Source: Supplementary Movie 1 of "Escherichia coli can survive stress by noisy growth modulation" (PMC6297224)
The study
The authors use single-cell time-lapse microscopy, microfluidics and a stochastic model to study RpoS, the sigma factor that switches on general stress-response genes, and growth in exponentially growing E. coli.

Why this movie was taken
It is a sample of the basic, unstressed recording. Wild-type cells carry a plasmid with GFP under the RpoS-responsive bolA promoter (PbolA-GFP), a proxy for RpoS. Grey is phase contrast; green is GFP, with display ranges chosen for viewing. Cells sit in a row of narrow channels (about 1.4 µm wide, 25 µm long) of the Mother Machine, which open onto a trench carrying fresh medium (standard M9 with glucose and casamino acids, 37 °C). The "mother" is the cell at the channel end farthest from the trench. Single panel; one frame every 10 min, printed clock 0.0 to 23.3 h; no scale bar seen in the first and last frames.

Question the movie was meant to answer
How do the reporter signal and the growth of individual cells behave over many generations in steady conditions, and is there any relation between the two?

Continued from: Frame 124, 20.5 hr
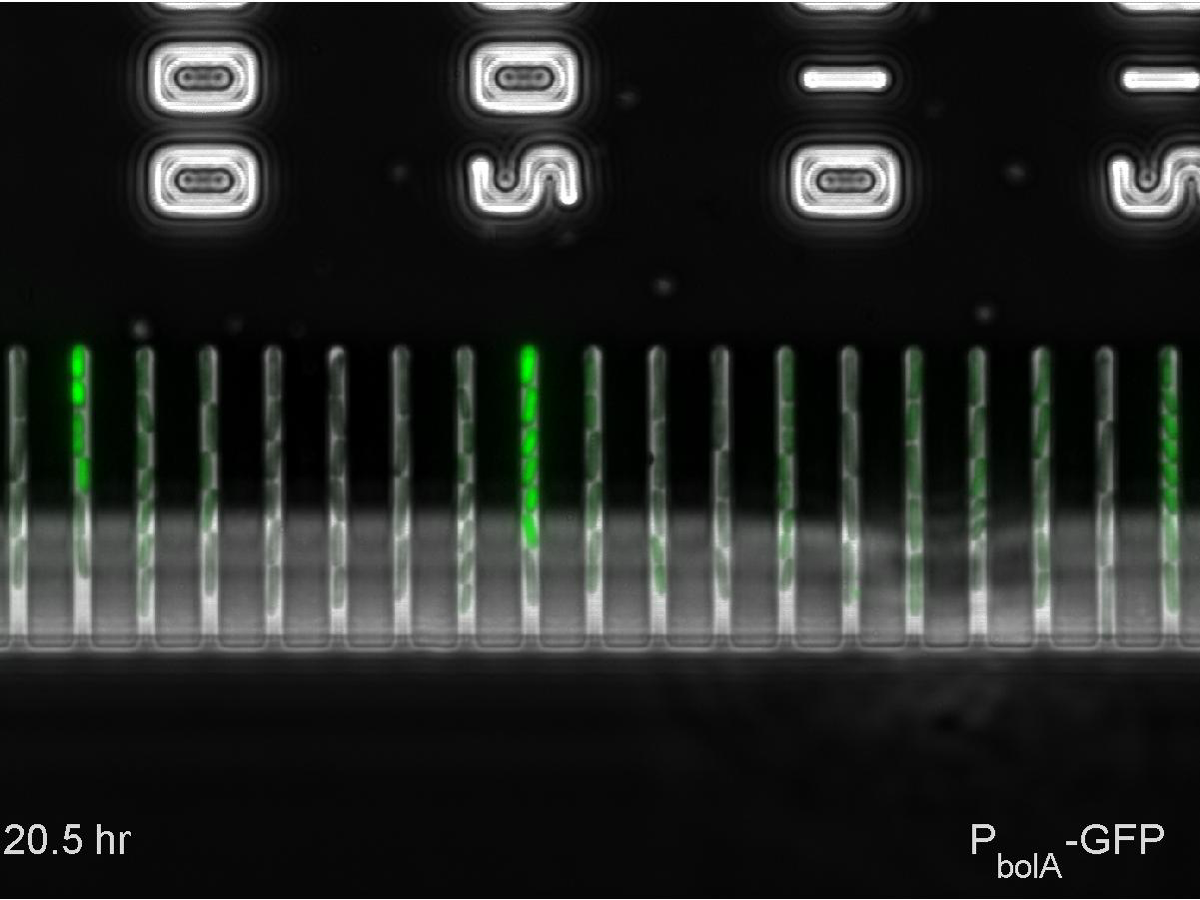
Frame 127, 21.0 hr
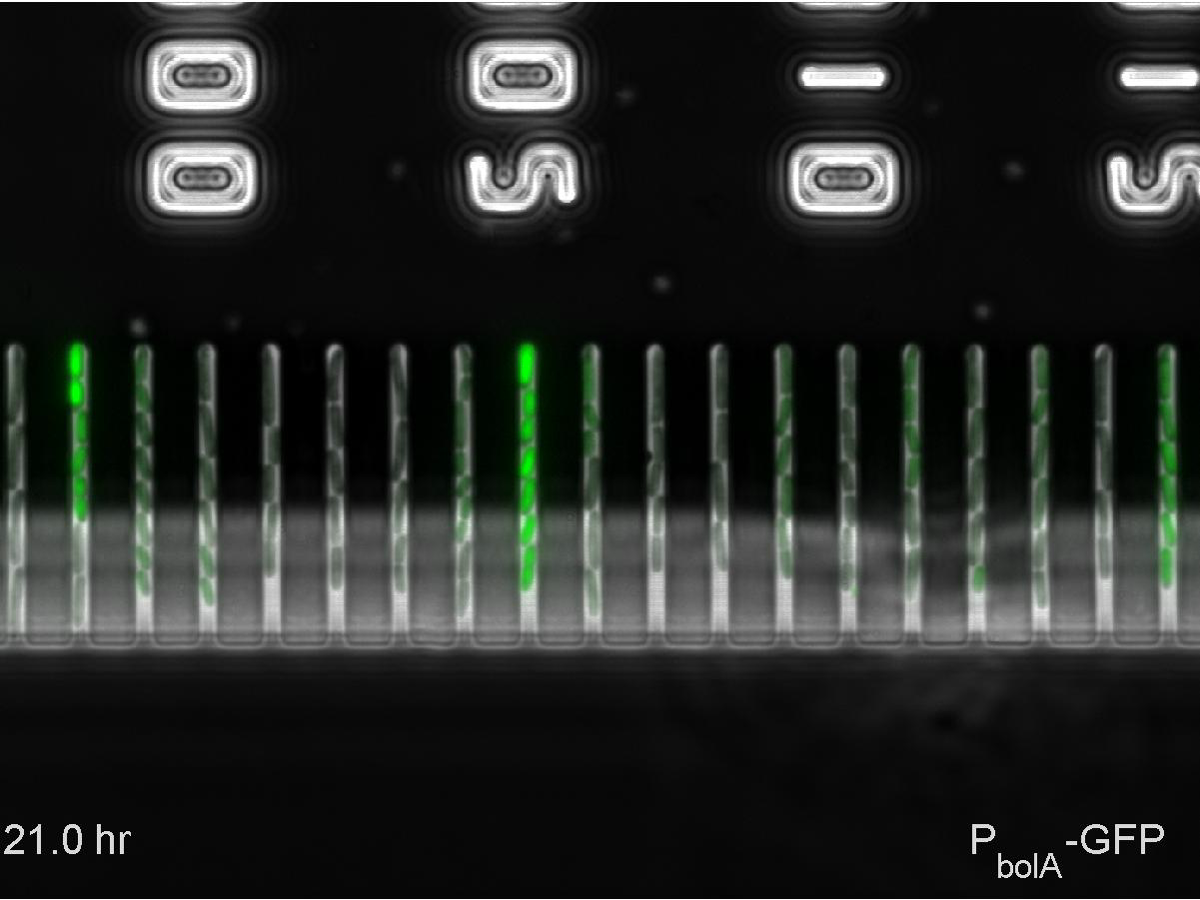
Within the near-edge family, RpoS activity and growth now separate along the lineage. The innermost pair, mother included, stays short and very bright, lengthening by no more than about 5% in half an hour. The next bright cells lengthen by roughly 25-30% and dim a little, as expected if growth dilutes GFP faster than it is made. The pair barely dilutes its reporter, so its brightness needs little new synthesis. The slowdown resembles the earlier stalled pair but has lasted longer: this mother was already bright and slow for hours before she divided, so the present frames cannot show which state came first.

The strengthening family grows faster without losing its signal. Its bright block lengthens by about 20%, having averaged nearer 13% per half hour before, and displaces its last dim relatives. Sustained synthesis must offset most of this dilution, yet the growth is still far below the near-doubling of dim cells in the same time. At the opposite edge, a moderate block lengthens by about 40% without clear dimming, supporting a fresh pulse compatible with growth. Elsewhere, weak mid-channel groups are pushed toward the opening by dimmer cells growing behind them.

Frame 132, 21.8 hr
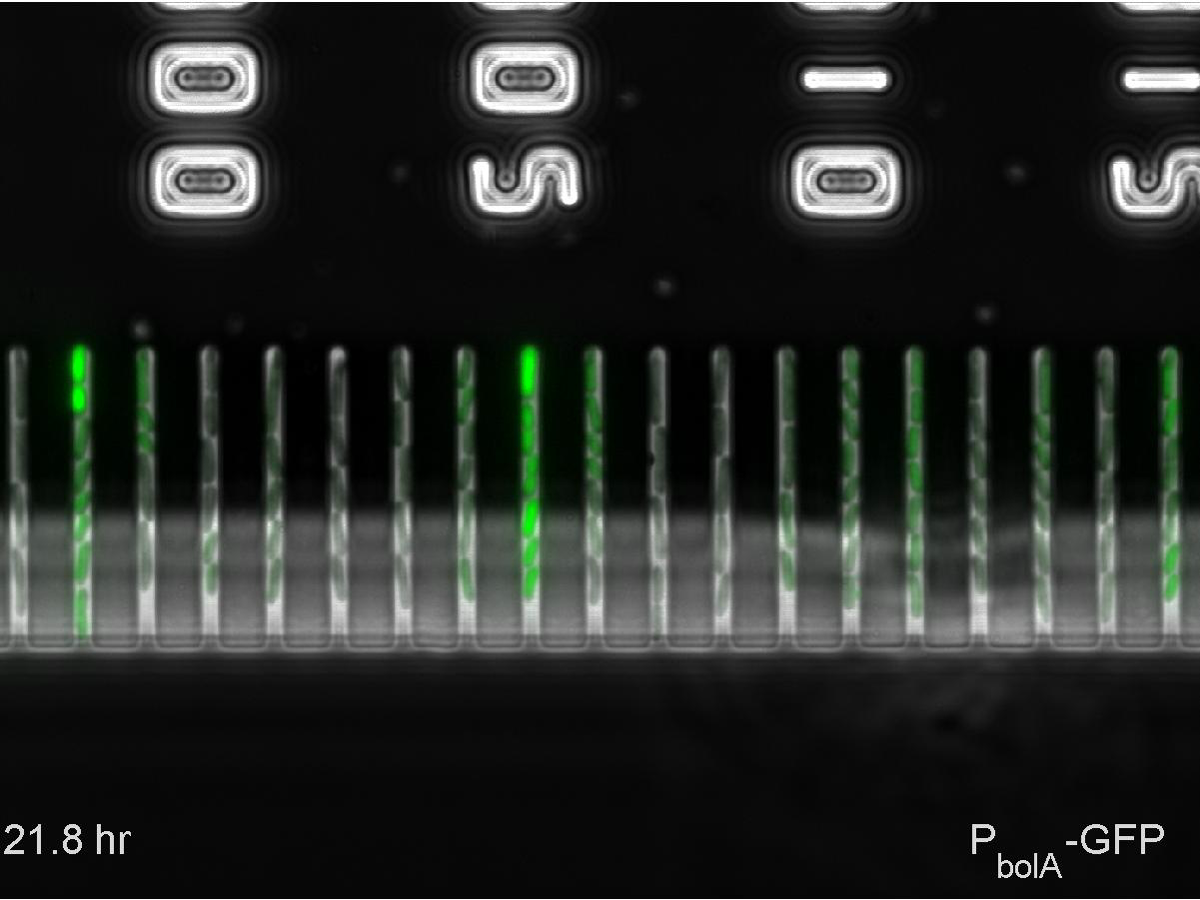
The split within the near-edge lineage widens: the innermost pair keeps strong RpoS activity with very little growth, while its relatives grow fast and dilute their GFP. The pair lengthens by about 10% in 50 min without dimming. The cells just beyond roughly double their combined length, dim clearly and displace the last dim relatives. Common medium and recent ancestry again point to an internal difference, though the pair could stay bright with little new synthesis.

The strengthening family may now be splitting similarly. Its mother lengthens by only about 20% and stays intensely bright, while relatives nearer the opening dim somewhat and some leave by 21.7 h. Strong activity may be narrowing to the mother, so the family-wide pulse seems to have passed its peak.

Several dim families brighten modestly, including inner cells beside each bright lineage and a whole channel toward the opposite edge. They still nearly fill their channels, so these are probably weak pulses compatible with growth.

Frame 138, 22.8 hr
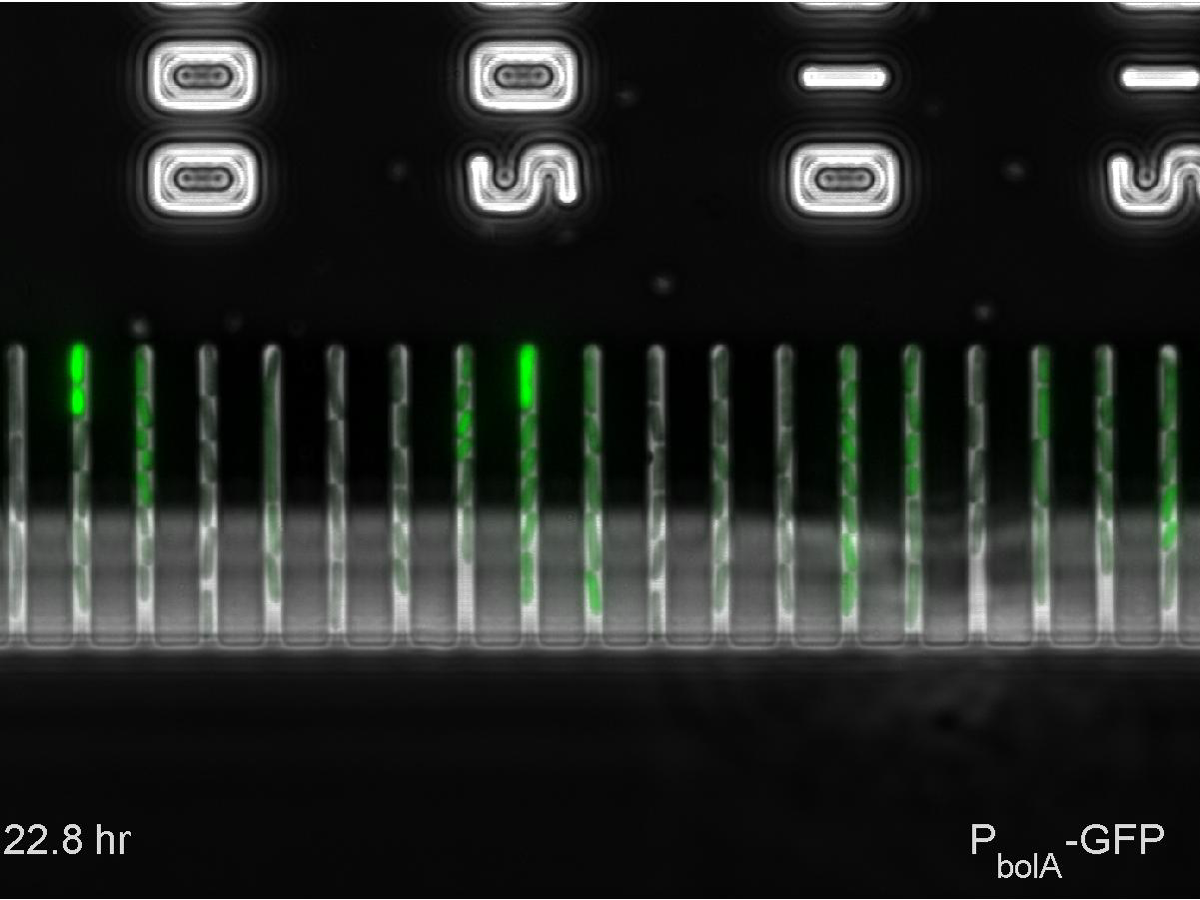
Strong RpoS activity has now narrowed to the innermost cells of the two bright lineages, while their faster-growing relatives clear the reporter. In the near-edge family, the innermost pair lengthens by less than 10% over an hour and stays very bright, but the cells just beyond refill the channel and become almost as dim as cells elsewhere. In the strengthening family, bright outer cells leave by about 22.7 h and the cells behind them fade. Their mother lengthens by about 25-30% without dimming or clearly dividing, so some synthesis probably continues there. This supports the earlier suspicion that the family-wide pulse had passed its peak.

Weaker activity rises beside both lineages. Next to the near-edge family, a moderate block lengthens and brightens; next to the strengthening family, short cells near the mother brighten from about 22.2 h. Both rises imply new synthesis or plasmid gain, and both families grow at roughly half the dim-cell pace or less. At the opposite edge, growth behind the pulse carries its brightest cells outward, leaving a dimmer mother.

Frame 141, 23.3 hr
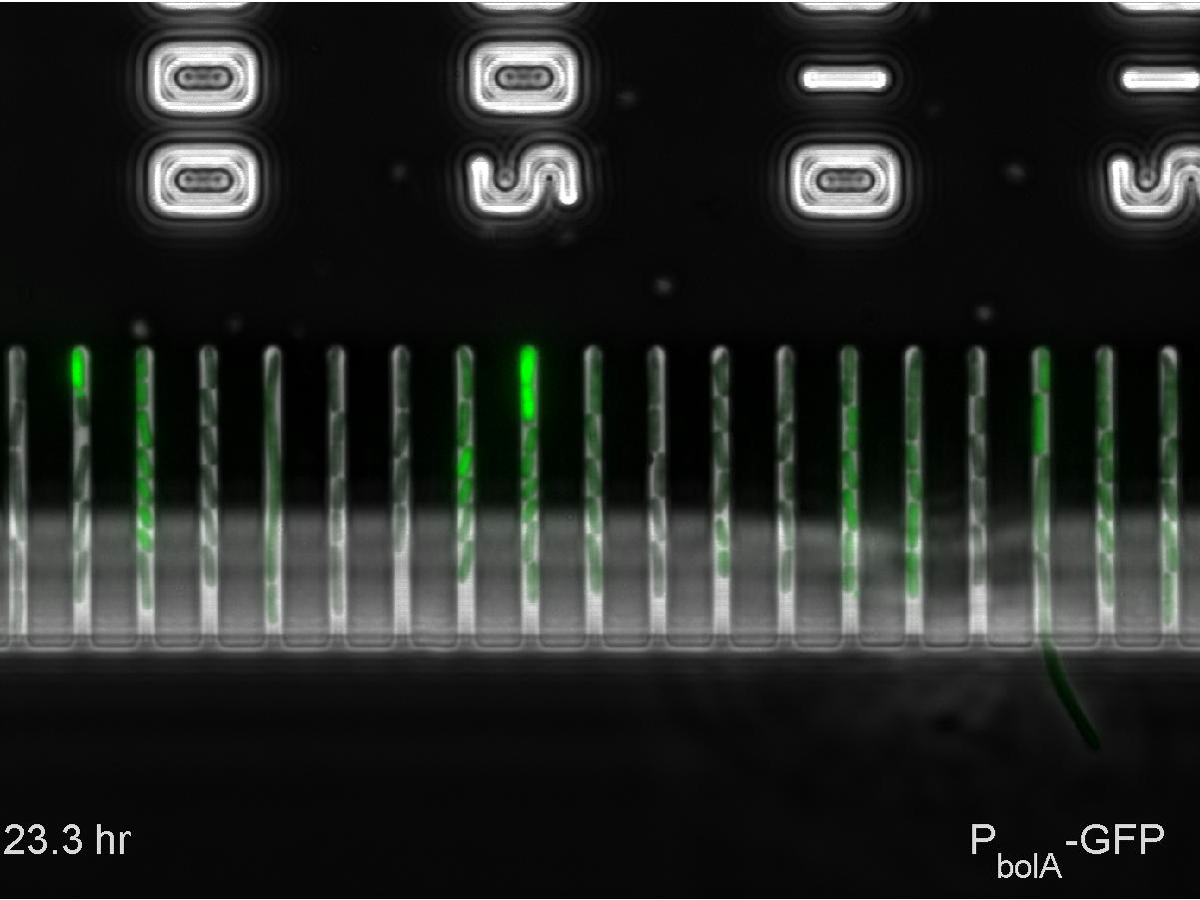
The near-edge pair separates abruptly. The mother stays very bright, but her neighbour is still bright at 23.2 h; 10 min later its place holds a short dim cell and a gap. Growth cannot dilute GFP that fast. The neighbour may have leaked its contents through a damaged envelope, but the dim body still looks as dense as intact relatives, which a burst cell usually would not. Slipping out and replacement by a relative therefore remain possible. This loss says nothing about RpoS switching off.

In the strengthening family, the mother's bright cell lengthens by roughly a fifth and appears to divide into two very bright cells, so strong RpoS activity slows growth here without blocking division. The weaker pulses beside both bright lineages move outward as their cells grow, while the opposite-edge pulse is expelled by 23.3 h.

Two channels before that edge, several relatives become long without dividing, and a filament about 15 µm long extends into the trench. Its reporter is low, while the short mother and her neighbour in the same channel brighten and grow slowly, so blocked division here goes with growth rather than with high RpoS activity. Under steady medium, RpoS pulses remain individual; strong ones usually accompany slow growth, but the movie alone cannot establish which drives which.

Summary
RpoS activity rises and falls in individual *E. coli* lineages while medium and temperature stay constant. RpoS drives PbolA-GFP synthesis; elongation dilutes the reporter, and division passes it to relatives that growth pushes into the trench. Dim families double about every 35 min and keep refilling their channels. Weak pulses brighten families that grow somewhat more slowly and are often expelled within an hour or so. Strong pulses last hours in the innermost cells, where growth is much slower: the edge family from about 2 to 9 h, the pair that nearly stalled at 10.8-12.0 h and dimmed only by 18.3 h, a long mid-channel family until 17.7 h, and a near-edge mother that stayed bright from about 12.5 h to the end and once went over seven hours between divisions. Bright families clear when growth speeds up (9.5-10.8, 15.5-16.8, 17.5-19.3 h). Rises during elongation require new synthesis or plasmid gain. The pulses probably arise from internal fluctuations in RpoS production, degradation or competition with RpoD, none of which is visible here.

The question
Largely yes. The reporter pulses irregularly, and brightness and growth near the closed end are clearly opposed: doubling time lengthens stepwise from about 35 min in the dimmest cells to about 1.5 h at intermediate signal and 3 h in the brightest (rank correlation about -0.7, lost when times or channels are mismatched). The study's Pblc-GFP movie, another RpoS-controlled reporter, shows the same. The link is graded, not all-or-none: the block at 7.5-9.3 h nearly tripled while bright, and the family at 18.7-21.0 h sped up without dimming, but both grew well below the dim-cell rate. Order is unresolved. GFP level trails growth changes by roughly 40-60 min, as accumulation and dilution alone would produce, whereas estimated GFP production and growth change within about 20 min of each other, only one or two frames. GFP maturation, plasmid copy number and display saturation blur this further. Faster imaging with a chromosomal reporter could refine the order; perturbing RpoS and growth separately would test cause.

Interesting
1. Closely related cells diverge in the same channel (12.0-14.2 h, 17.5-18.3 h, 21.0-22.8 h): one branch stays slow and bright, the other speeds up and dims. Division might split RpoS regulators, plasmids or old-pole material unequally. The divergence is clear, its cause a guess, and retention of mothers favours seeing it there. Track sister pairs with a chromosomal reporter, a constitutive control and pole age.

2. The near-edge mother's very bright neighbour is lost between 23.2 and 23.3 h, leaving a short, dim but still dense cell and a gap. Leakage, or exit and replacement, could explain it, and one event cannot tie it to RpoS. Image faster with propidium iodide and compare death rates in bright, dim and *rpoS*-null cells.

3. Filaments form at low reporter: a dim mother reached about 12 µm at 9.3 h, and a dim filament about 15 µm long entered the trench at 23.3 h. Division is delayed while elongation continues, perhaps through an SOS response to DNA damage. The delay is clear; SOS is speculative, and high RpoS activity looks unlikely to be the cause. Combine an SOS reporter with labelled FtsZ and nucleoids, and test *sulA* and *rpoS* mutants.

